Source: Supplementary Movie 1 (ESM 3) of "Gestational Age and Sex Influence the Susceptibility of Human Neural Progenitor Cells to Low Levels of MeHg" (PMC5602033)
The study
The authors grow human neural progenitor cells from fetal forebrain cortex as floating neurospheres, and test how low, nanomolar doses of methylmercury act on them, comparing gestational ages and male and female donors.

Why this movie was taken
It appears to be part of the basic description of the cultures. An intact neurosphere was plated on poly-D-lysine and laminin, left to attach overnight in medium without EGF and FGF, and filmed in a Cell-IQ incubator. The frames are labelled "M control": control means no methylmercury; M probably means male donor, but this is not stated. Phase contrast only, with no fluorescent markers; one panel. The methods give one image every 30 min over 26 h, but the printed clock runs from 1/2/11 20:48 to 4/2/11 22:31, about 74 h if read as day/month. Scale not given. Donor age is probably 8.5 weeks after conception.

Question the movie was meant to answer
What shapes do cells of an untreated, plated neurosphere have, and how do their shape and position behave over time?

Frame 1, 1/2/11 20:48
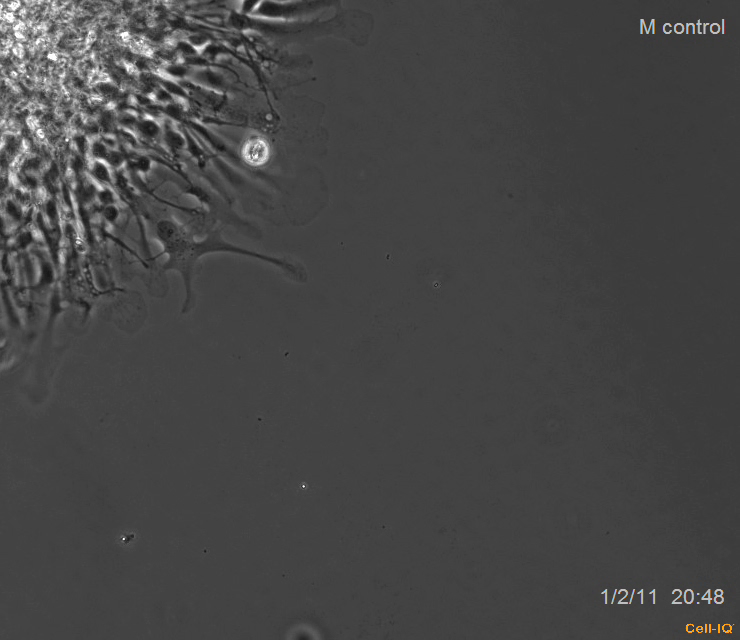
A neurosphere is a ball of human fetal cortical progenitors, probably mixed with newborn neurons and glia. EGF and FGF keep such cells dividing; once these are withdrawn and laminin is offered, progenitors typically grip the substrate through integrins, crawl outward and begin to differentiate. Radial glia-like cells often lead and lay down tracks for neuron-like cells. With no methylmercury present, this movie asks which shapes the cells take and how stable those shapes and positions are.

After its night of attachment, the sphere is already anchored and spreading. Its core is still too thick to resolve single cells, but around it elongated cells point radially outward, as expected if crowding and open laminin favour outward migration. At least two forms are present: compact, phase-dark bodies with thin processes, probably neuronal or immature, and broad, flat cells with very thin lamellae at the rim, more glia- or progenitor-like. One large flat cell, with a clear nucleus and granules beside it, extends several arms, the longest ending in a fan-shaped tip over bare substrate. Without markers, these identities are guesses. A round, bright cell at the margin may be dividing, dying or poorly attached; later frames may tell. The laminin beyond is essentially uncolonized.

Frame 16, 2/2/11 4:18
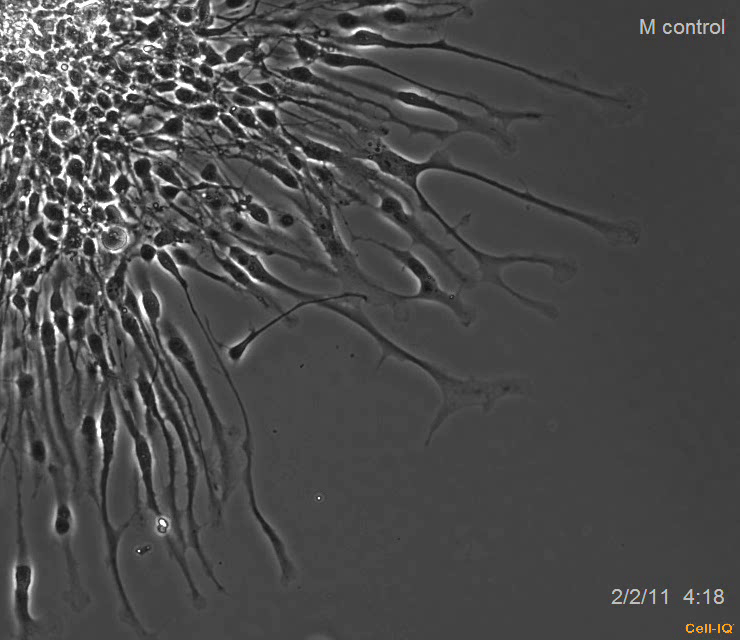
The neurosphere is turning from a ball into a radial sheet: cells extend leading processes over the laminin, and many bodies follow, thinning the core until single cells resolve in its outer part (a focus change may have helped in the first hour). The outgrowth roughly doubles its reach in 7.5 h. Process tips end in fan-shaped lamellae, where actin assembly and integrin adhesion probably supply traction. The large flat cell has lengthened its leading arm far more than its body has advanced, and the tip has branched.

Shape and position are not tightly coupled. One small, neuron-like cell slides outward along a long, straight process between about 21:48 and 23:18, then parks beside it. Its body stays almost in place for the next five hours while its own processes remodel, ending with one long process that reaches across the flat cell's arm, perhaps using it as support.

The bright round cell has left the margin by 21:18, so division and detachment both remain possible. Another cell near the core stays round from 0:48 to 4:18. It sometimes shows a bar across its centre, like chromosomes lined up at metaphase, so mitosis is likely although unusually slow; stress or poor attachment is the alternative.

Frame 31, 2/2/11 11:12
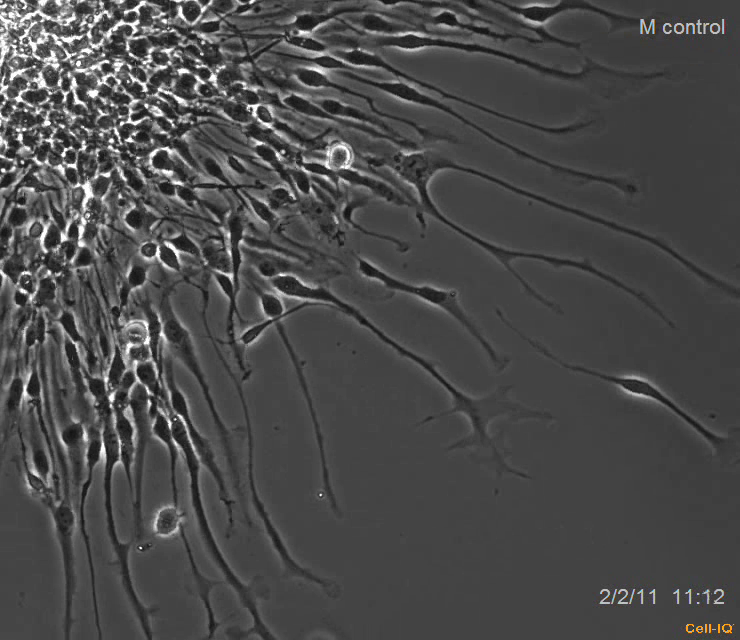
The outgrowth now includes a cell migrating free of the sheet, and it moves in steps. A bipolar cell beside the granular, two-armed cell lengthens its leading process for hours with little body movement. Between 8:48 and 9:18 its body jumps about two body lengths along that path and becomes compact and rounded; by 11:12 it is a spindle on bare laminin with a thin trailing process. In migrating neurons, dynein pulls the nucleus forward and myosin pushes from behind; something similar is likely here. Human outer radial glia jump and then divide (PMC7467727), but this cell does not divide in the two hours after its jump.

Other cells extend without relocating. The granular cell drives one arm out of view while its body hardly shifts, and the flat cell's fan-like tip splits into spiky branches. The small neuron-like cell remains near its post.

The long-rounded cell near the core proves to be mitotic: by 4:48 it is two apposed bodies, each with a central bar, probably separated chromosomes, and both have flattened by 5:18. Proliferation therefore continues without EGF and FGF. A cell among the outer processes rounds by 5:48, stays spherical for about five hours and is irregular by 11:03; after the first case, such long rounding does not exclude mitosis.

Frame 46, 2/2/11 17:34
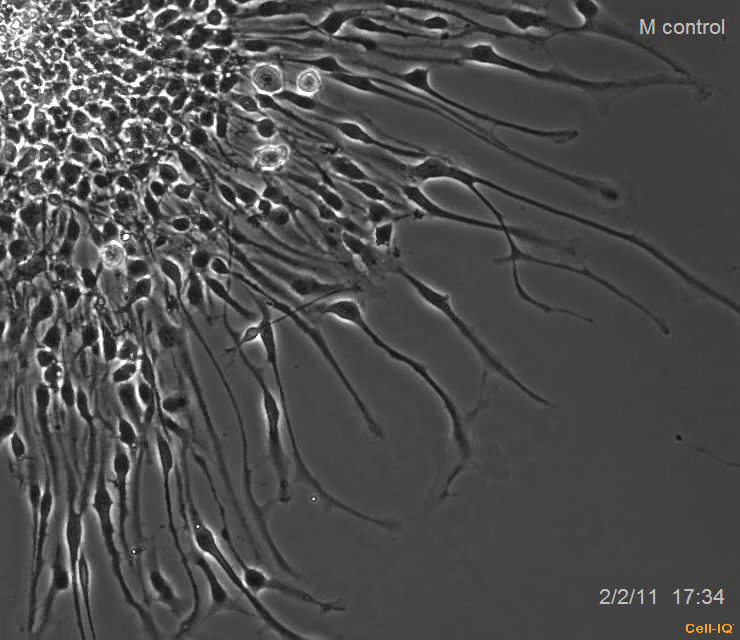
A division is now resolved among the outer processes. The cell that had been round there for over five hours is oval at 11:12, two touching dark bodies at 11:16, and two separating, elongating daughters by 11:44. A second long-rounded cell nearer the core splits into two flattened bodies by 12:41, and a third, round since 13:11, lengthens by 17:34. Long rounding here thus ends in mitosis at least twice, so round shape alone is no sign of stress.

The pioneer that left the sheet repeatedly reverses its polarity. By 11:44 its outer lamella has collapsed and its broad end points back toward the sheet; a fan re-forms at the outer tip by 12:41, while small remnants mark the old trailing process. A new arm grows from the sheet side by 14:41, and the cell turns. At 15:34 a compact, dark bulb hangs from it on a thin thread, then shrinks as the thread shortens, so it is more likely a retracting arm than a daughter. By 17:34 only a thin tail ending in a small bulb remains in view.

Leading processes are provisional too. The flat cell loses most of its spiky branches and keeps one bent arm, while its body moves modestly outward. The small neuron-like cell holds its post, its long process now crossing several others.

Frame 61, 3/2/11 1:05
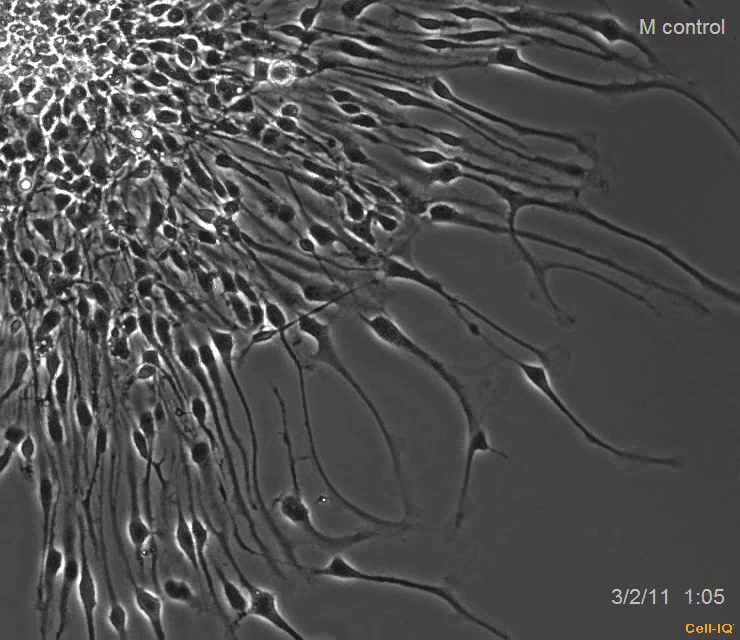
Proliferation continues alongside migration, even without EGF and FGF. The cell that lengthened at 17:34 gives way to two dark bodies by 18:05. At 20:05 a round cell nearer the core is replaced by two small bodies, each with a central bar, as expected when chromosomes have just separated. A third cell stays round from 19:05 to 23:05, about four hours, and dark paired bodies occupy its place by 23:35, so slow mitotic rounding is common here.

Cell bodies are now filling in behind processes that had already extended, so the core thins while much of the fringe advances little. Beyond it, one bipolar cell withdraws its leading process by 21:05, regrows a long one by 22:35, withdraws it again by 23:05, and shifts its body outward only as the next long process forms, repeating the extend-then-translocate pattern. Another spindle cell moves earlier, then slows, broadens and leaves a thin trailing process. The flat cell re-branches and reselects an arm; the dark triangular swelling now on it could be a retracted tip or a second small cell.

The departed pioneer has probably returned. A cell enters near its former tail at 18:35, shows two thread-linked lobes at 19:05, and is back as a single curved body from 20:35 to 22:35. Since the pioneer earlier formed a similar bulb while retracting an arm, daughters seem less likely. The small neuron-like cell still holds its post.

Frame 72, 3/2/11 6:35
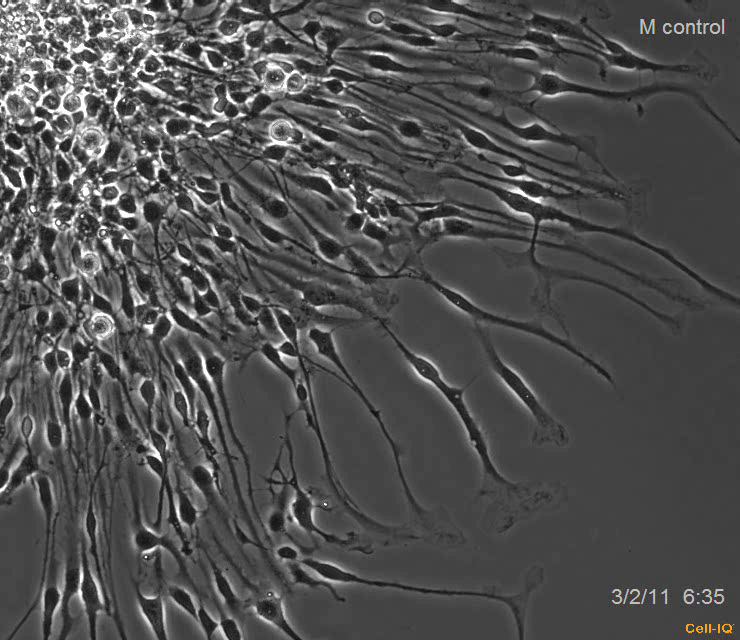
Cells at the outer edge keep dividing while they migrate. Among the outer processes, a cell round at 1:35 and 2:05 is two touching bodies at 2:35 and has re-spread by 3:05, so here rounding lasts only about an hour. A round cell beside the base of a long outer process at 4:05 is likewise replaced by two small, touching bodies at 4:35. At the far fringe, a cell rounds by 3:35 and looks shrunken and blebbed at 5:35, yet by 6:05 an elongated, attached cell lies there and extends a process by 6:35. That recovery argues against death; mitosis is possible, though no split is seen.

Migration is not steadily outward. The free spindle cell withdraws its long leading process by 3:05, shifts outward by 5:35, then returns almost to its starting position with a broad new lamella, perhaps because its outer adhesions let go. The triangular swelling behaves as part of the flat cell's arm, which reorients repeatedly before spreading a ruffled tip; a second cell now seems less likely.

A small, compact cell appears by 2:35 on the neuron-like cell's long process, moves back along it, turns onto a neighbour's process by about 5:05 and travels outward there, apparently using both as tracks. The neuron-like cell itself remains near its post: it loses its long process by about 5:35, shifts slightly, and sends out a new long one in another direction by 6:35.

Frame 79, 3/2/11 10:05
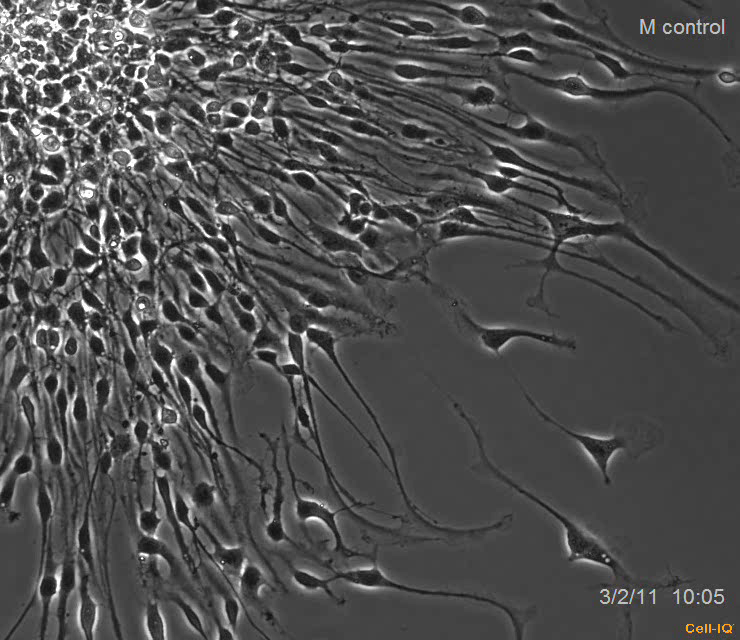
Cells at the fringe are breaking away from the sheet, and long-held leading processes now become the routes their bodies follow. The flat cell, whose arm had long outrun its body, keeps its body nearly in place until about 7:35 while its ruffled tip contracts and turns. The body then advances through every later view, drawing out a long, thin tail that has lost its visible link to the sheet by 10:05. Release of rear adhesions, perhaps with myosin contraction, probably permits this late, fast phase.

Its two neighbours show that detachment does not dictate direction. The free spindle cell resumes outward travel and becomes three-pointed with a fan-like lamella, whereas the cell next to it moves outward until 8:05, then falls back and shortens its leading process.

Division continues in the same zone. A cell round at 8:05 is two apposed bodies at 8:35, each with a central bar, probably its separated chromosomes, and is gone from view as spheres by 9:05. Another rounds up by 8:05, is blebbed at 9:05 and gives way to two touching dark cells by 9:35 that then move apart, so blebbing here accompanies division rather than death. Most round cells of 6:35 have also gone by 8:05.

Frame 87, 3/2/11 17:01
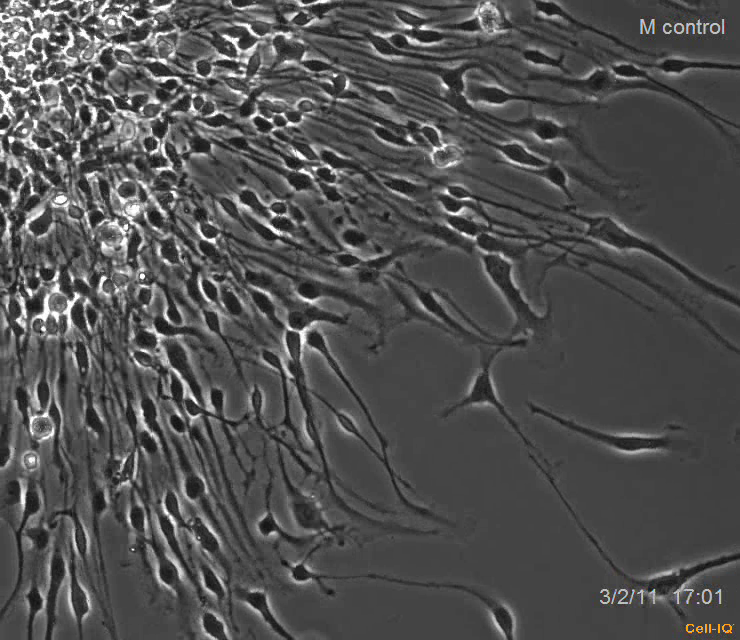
A bipolar cell at the fringe now shows most cleanly that a leading process can serve as its own track. Its body slides through every view along a long, curved process already laid down by 10:05, leaving an equally thin trailing process. Such nucleus-through-process movement resembles that of migrating neurons, though cell type remains unproven.

Detached cells are also regaining contact. The flat cell advances until about 12:01, then slows as its tail thins and its leading arm swings outward. The three-armed neighbour meets the end of that tail, while two broad cells push out of the sheet, one behind a large lamella, and reach the neighbour by 17:01. Contact may guide or steady these cells, but chance overlap is possible. The free spindle cell simply loses its third arm and moves little.

Division continues: near the core, a round cell at 13:01 is two lobed bodies at 14:01 and gone by 15:01. Farther out, a sphere seen at 16:01 and another that has been round since 14:01 both turn lobed or irregular by 17:01, so the longer rounding need not mean that the second cell is stalled.

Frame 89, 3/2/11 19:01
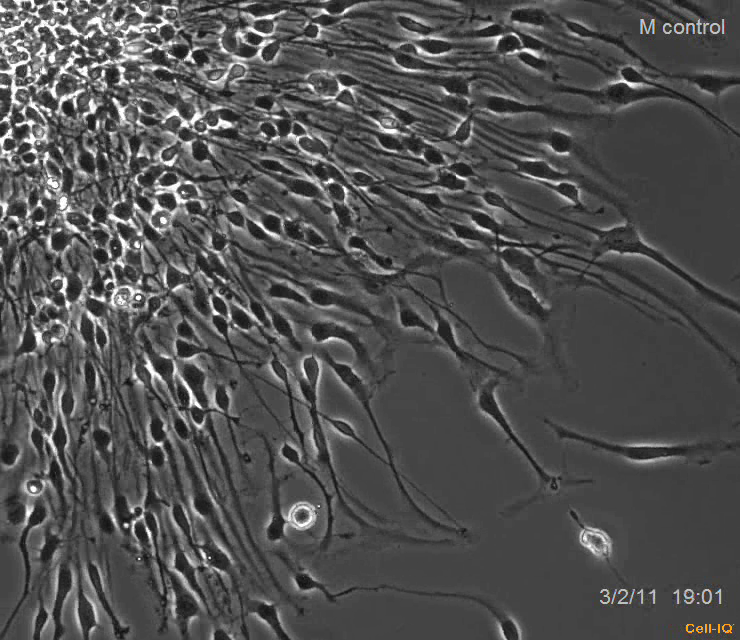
The flat pioneer has probably lost its forward grip and collapsed back along its own tail. By 18:01 its spread body and leading arm are gone, and a compact, phase-bright body with thin processes at both ends lies where the tail had run. Failed front adhesions plus tail tension would explain such recoil. Mitotic rounding or early death is also possible, since it stays lobed at 19:01. Its three-armed neighbour loses a side arm and visible contact with the tail, then sprouts branches at its tip, as if sampling the substrate again.

A broad cell within the fringe withdraws its lamella by 18:01, looks blebbed, and is a smooth sphere by 19:01; this fits entry into mitosis, but no split is seen. Both outer cells that were lobed or irregular at 17:01 are replaced by dark, re-spreading cells by 18:01, a close pair in the case of the one that had been round since 14:01. This favours completed division, whereas small bright bodies that persist may be stressed or dying.

Nearby, a long-process cell holds its body until 18:01, then advances along that process. The free spindle cell lengthens its leading process, with little body movement.

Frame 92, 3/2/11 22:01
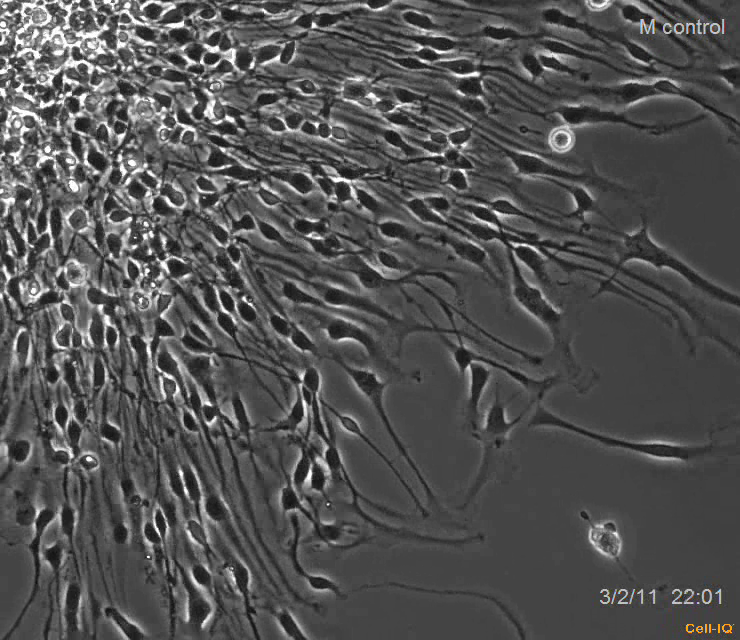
Cells behind the fringe are catching up with their leaders and rejoining the sheet to a cell that had left it. Two followers slide outward in succession along the path of the three-armed cell, until three bodies line up closely by 22:01. That cell's branched tip withdraws and bends by 20:01, then its body shifts outward and spreads. The free spindle cell barely moves, but its rear broadens where sheet processes now reach it, so contact is probably being restored.

The sphere within the fringe lasts until 20:01; by 21:01 dark, elongated bodies lie side by side there. This favours completed division, though crowding neighbours hide the split. Higher along the fringe, a flat, dark cell is replaced by a smooth sphere between 21:01 and 22:01, probably entering mitosis.

The collapsed pioneer, by contrast, has stayed lobed and granular for at least four hours without dividing or re-spreading, and by 22:01 a small, dark bleb bulges from one side. Mitosis now looks unlikely; injury or slow death, with the membrane giving way from the cortex, is more plausible. Persistent small bright bodies near the core may also be dying cells.

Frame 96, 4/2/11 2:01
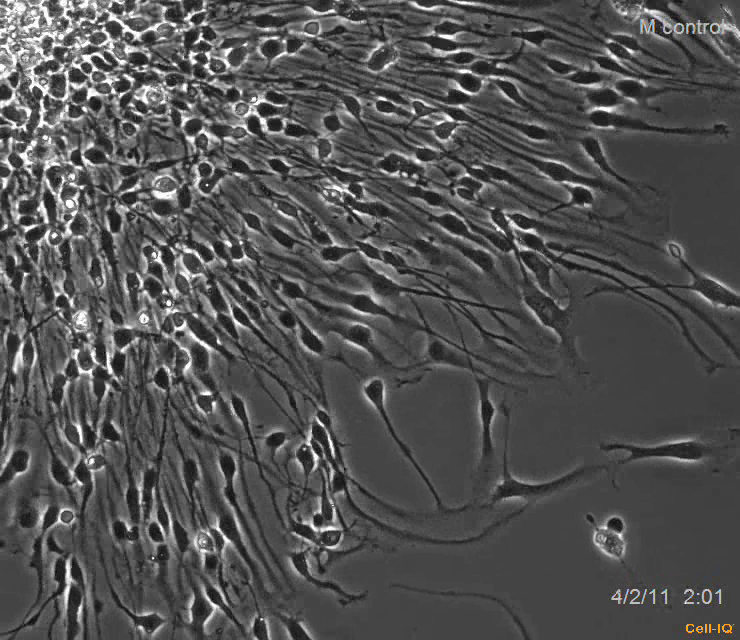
Division continues in both the inner outgrowth and the fringe. The fringe sphere of 22:01 has become two dark bodies side by side by 23:01. Near the core, a round cell at 23:01 becomes two touching round cells by 0:01. In the upper fringe, another spread cell rounds up by 0:01, looks blebbed at 1:01 and is replaced by two dark bodies side by side at 2:01, so even outer migrating cells pause, divide and re-spread.

Contacts outside the sheet remain temporary. The free spindle cell loses its rear link by 23:01; the former three-armed cell then moves outward, pivots and extends an arm that meets the spindle's tail at 1:01, but a gap has reopened by 2:01. Above them, a branched cell advances along its thick leading process, its side arms gone. Another loses its trailing process yet barely moves, so rear release alone does not produce translocation.

The collapsed pioneer has not re-spread after eight hours, and its dark bleb grows in every view. Steady swelling without recovery fits injury or death better than a stalled mitosis.

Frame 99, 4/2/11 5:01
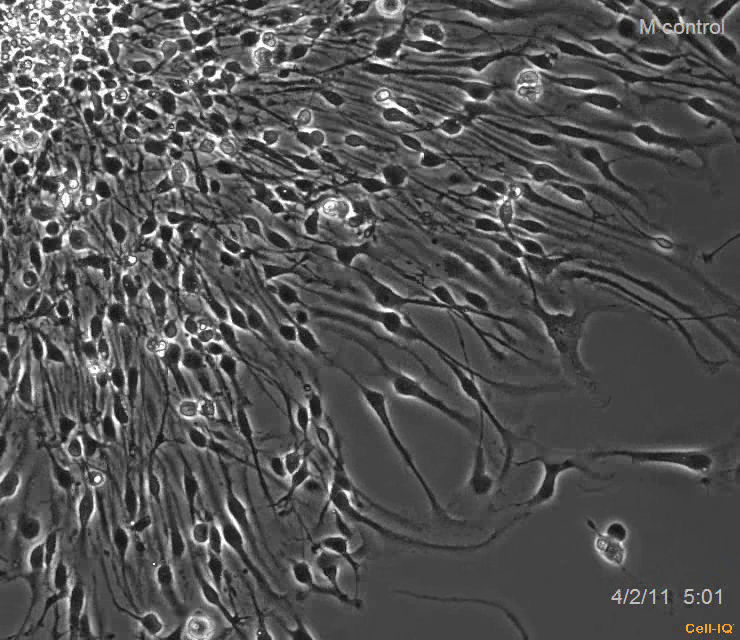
Migration and division now run side by side at the fringe. A cell in the upper outgrowth is round at 3:01 and 4:01 and forms two closely apposed bodies by 5:01, fitting cytokinesis. A touching pair in the lower outgrowth may also be newborn, and a smooth sphere near the lower fringe is probably entering mitosis.

Followers are colonizing the gap behind the free cells. One vertical spindle slides its body stepwise to its leading end, becoming compact and trailing a long process, while two others push out of the sheet. Yet their neighbour with a long process holds its body for three hours, so extension alone does not trigger translocation.

The former three-armed cell again reaches the free spindle's tail by 4:01, then advances as its long arm shortens into several short ones, with firm contact uncertain. A bright cell mid-outgrowth turns lobed with dark debris-like bodies nearby, perhaps dying. The collapsed pioneer still does not re-spread after eleven hours while its dark bleb keeps swelling, making recovery unlikely.

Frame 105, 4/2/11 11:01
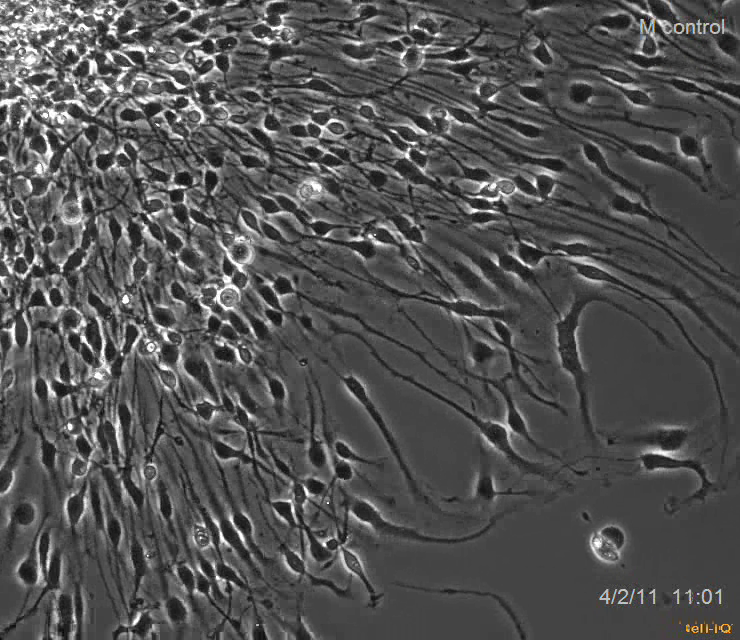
Outside the sheet, a cell is now migrating along a neighbour's path rather than over open laminin. The former three-armed cell draws in its arms by 6:01 and stays compact at the free spindle's tail through 7:01. It then elongates and slides along that tail until it lies beside the spindle by 9:01. Meanwhile the spindle loses its long tail and shortens without advancing. By 11:01 the newcomer sends a curved process ending in a fan-like lamella beyond it, as if changing from follower to leader. Contact guidance is likely, though shared laminin or deposited matrix could also steer it.

Behind them, one follower shifts outward, while its long-process neighbour still holds its body after nine hours. The branched flat cell instead extends an arm toward the pair.

Divisions continue: in the upper fringe a sphere at 8:01 is probably two apposed bodies by 9:01. An inner cell round for at least three hours is gone by 10:01, so long rounding need not mean death. The collapsed pioneer remains unrecovered after seventeen hours.

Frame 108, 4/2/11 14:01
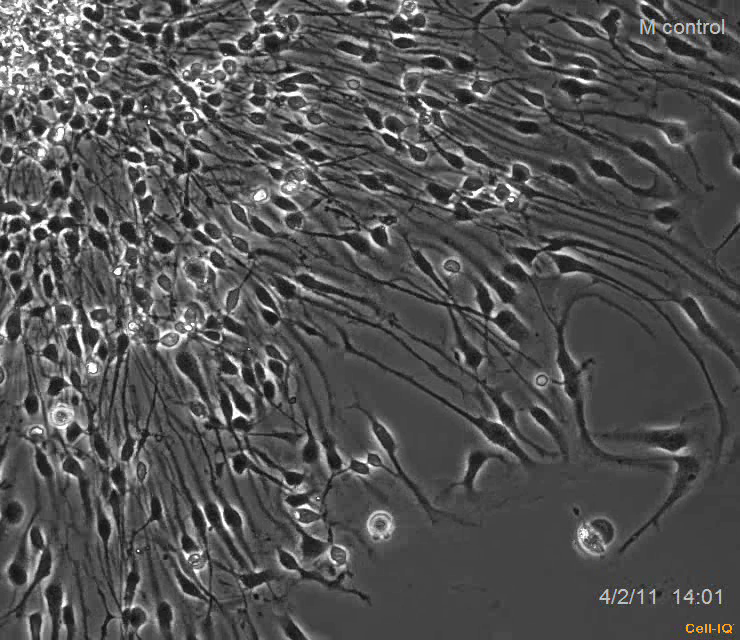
A long-process cell at the lower fringe gives up that process and rounds instead of migrating along it. Its body has hardly advanced for several hours, and it keeps the process through 13:01, though its body looks broader. By 14:01 the process is gone and a smooth, bright sphere occupies almost the same spot. Mitotic entry is likely, given earlier cases here, but detachment remains possible until it splits or re-spreads. Its neighbour, the cell whose body was still held back at 11:01, keeps its own long process, so similar-looking cells choose different courses.

The newcomer beside the free spindle completes its change to leader: its curved process swings back inward by 12:01, then its body moves into the bend by 13:01, drawing out a tail that meets the branched flat cell's arm. The spindle itself stays put, so leading a neighbour does not require continued motion.

Near the core, a round cell at 11:01 appears as closely apposed bodies at 12:01 and is gone by 13:01, fitting rapid cytokinesis and re-spreading. The collapsed pioneer stays attached after twenty hours, but its dark bleb now forms about half of its outline, as expected of a dying, swelling cell.

